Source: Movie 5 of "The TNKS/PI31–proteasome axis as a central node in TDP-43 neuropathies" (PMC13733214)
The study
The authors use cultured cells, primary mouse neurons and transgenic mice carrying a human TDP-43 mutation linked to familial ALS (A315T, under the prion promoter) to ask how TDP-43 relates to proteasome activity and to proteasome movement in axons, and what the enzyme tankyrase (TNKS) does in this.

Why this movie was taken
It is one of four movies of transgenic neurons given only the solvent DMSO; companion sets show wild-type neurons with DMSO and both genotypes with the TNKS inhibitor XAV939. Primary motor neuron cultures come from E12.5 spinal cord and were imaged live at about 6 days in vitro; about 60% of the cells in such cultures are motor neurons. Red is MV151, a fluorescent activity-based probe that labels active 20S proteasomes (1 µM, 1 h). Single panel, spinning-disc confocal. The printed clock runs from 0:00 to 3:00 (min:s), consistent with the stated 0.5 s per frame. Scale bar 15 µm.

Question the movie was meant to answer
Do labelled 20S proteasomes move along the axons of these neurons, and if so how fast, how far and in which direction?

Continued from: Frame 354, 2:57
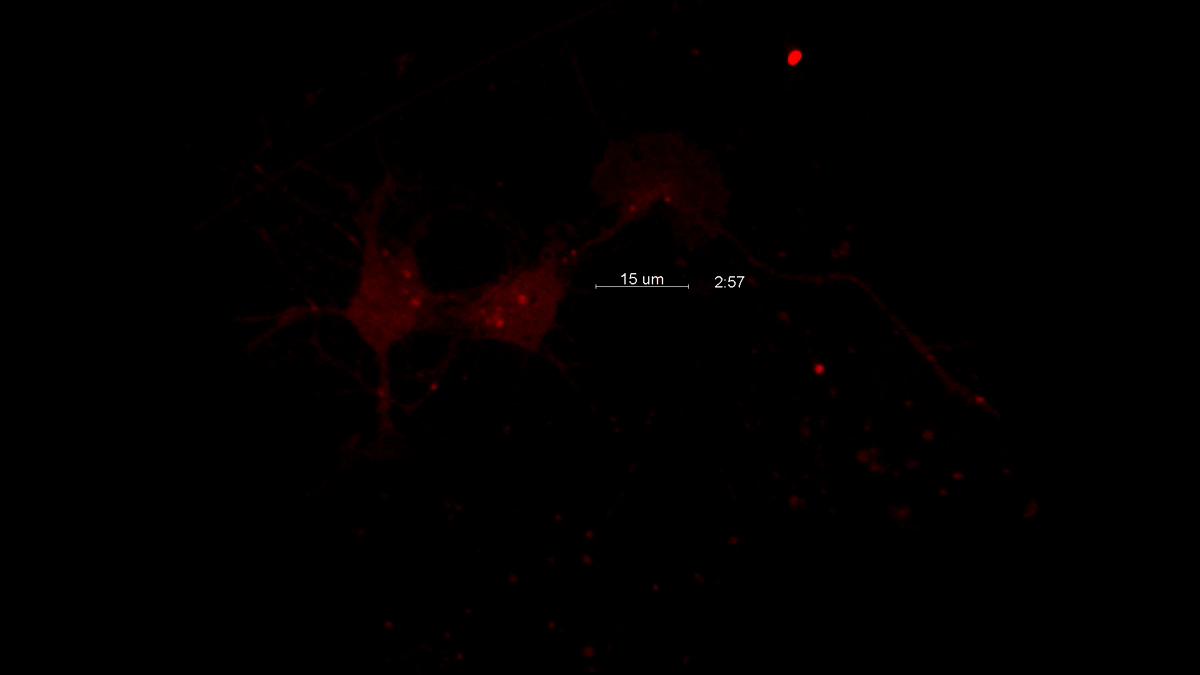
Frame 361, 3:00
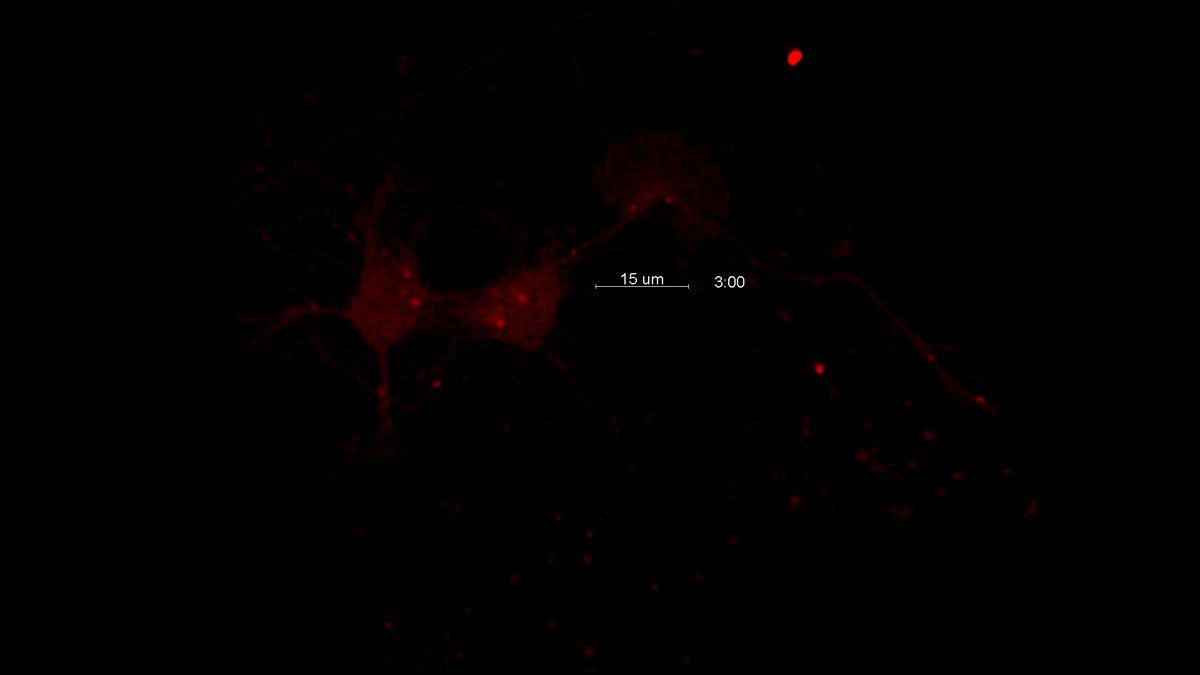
The labelled proteasome cluster beyond the neurite bend makes one more short advance, so its stop-and-go travel continues to the end of the recording. It moves about 0.6 µm along the same thin limb, mostly after 2:58 (near 0.2 µm/s), while the somatic and link puncta hold position, so cell or stage drift does not explain the step. Brief motor engagement remains the likeliest cause, but the limb's polarity is still unknown. The punctum on the curved neurite also advances about 0.5 µm. The dim cargo, the distal punctum and the far-end punctum on the axon-like process pause. The grainier image in the last frame does not indicate proteasome loss.

Adding up the movie, the dim cargo travelled farthest, almost 20 µm toward the lamella in about 70 seconds, at 0.3 µm/s between stops. The curved-neurite cluster covered some 10 µm in three minutes (0.06 µm/s on average), and the distal cluster and the one beyond the bend about 6 µm each (0.03 µm/s). The bright clusters spent much of the time paused. Net travel on the axon-like route was toward the lamella, retrograde only if this is the right-hand neuron's axon.

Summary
MV151-labelled proteasomes in these TDP-43 A315T spinal neurons form a dispersed pool plus bright clusters, or labelled organelles. The clusters differ in mobility. Those in the two somata stay confined throughout, as anchored or stored material would, while several in thin neurites move in steps separated by pauses. The cluster at the neurite bend steps at 0:11–0:19, climbs its limb until about 1:12, pauses for some 70 s, then resumes from about 2:20 to 3:00. A cluster on the curved neurite beside the left neuron's lateral dendrite moves toward that dendrite, mainly at 0:45–1:05 and 2:34–3:00. On the axon-like process, the distal cluster moves toward the lamella and right-hand soma, slips back about 1 µm at 1:36–1:45, then advances again by 2:57. A dim cargo leaves its position at about 1:40 and runs inward until 2:24 and again at 2:38–2:46. Clusters at the lamella's far edge and on the link also move inward, and another enters across the border of the field from about 0:25. Motor pulling with pauses and occasional reversal probably explains this best; slow cytoskeletal flow may add to the smaller shifts.

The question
Yes for clusters in neurites; for axons only if the axon-like process is one. The dim cargo goes almost 20 µm in about 70 s, at 0.3 µm/s between stops. The curved-neurite cluster shifts about 10 µm net (0.06 µm/s on average), and the distal cluster and the one beyond the bend about 6 µm each (0.03 µm/s, with steps near 0.1–0.3 µm/s). The lamella's far-edge cluster shifts about 4 µm and the link cluster about 3 µm, as does the far-end cluster between 0:45 and 3:00. Along the axon-like route all net movement is toward the right-hand soma, retrograde if this is that cell's axon, which is unproven. The directions of the bend and curved-neurite clusters cannot be assigned. Dispersed proteasomes cannot be tracked singly, though between about 0:45 and 2:20 their signal falls in one branch of the left neuron's lateral dendrite and rises in the other, probably because the branches change shape. One wild-type DMSO companion has longer or faster runs, near 0.5–0.8 µm/s, but comparing single movies cannot establish a genotype or TNKS effect.

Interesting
First, the clusters along one route share an inward bias, yet one at the lamella's near edge stays fixed and the dim cargo overtakes the distal cluster just as that slips back. This favours independent motor-driven cargo over bulk flow. I am confident of the bias and of the dim run; whether it passed or split from the distal cluster is less sure. Dynein inhibition, with mitochondria and microtubule marks tracked alongside and an axon marker, would test the cause.

Second, mobile neurite clusters contrast with confined somatic ones, and the fastest cargo is the dimmest. They may be different structures, such as transported vesicles versus lysosomes or proteasome stores. The contrast is clear; identity is a guess. Co-imaging LAMP1 and a tagged proteasome subunit, with epoxomicin pretreatment to block specific MV151 labelling, would test it.

Third, the broad lamella carries diffuse MV151 signal beside the axon-like process. It could be an axonal lamella or a flattened non-neuronal cell that the axon follows; I cannot favour either strongly. Sparse membrane labelling, with tau and glial marker staining afterward, would decide.

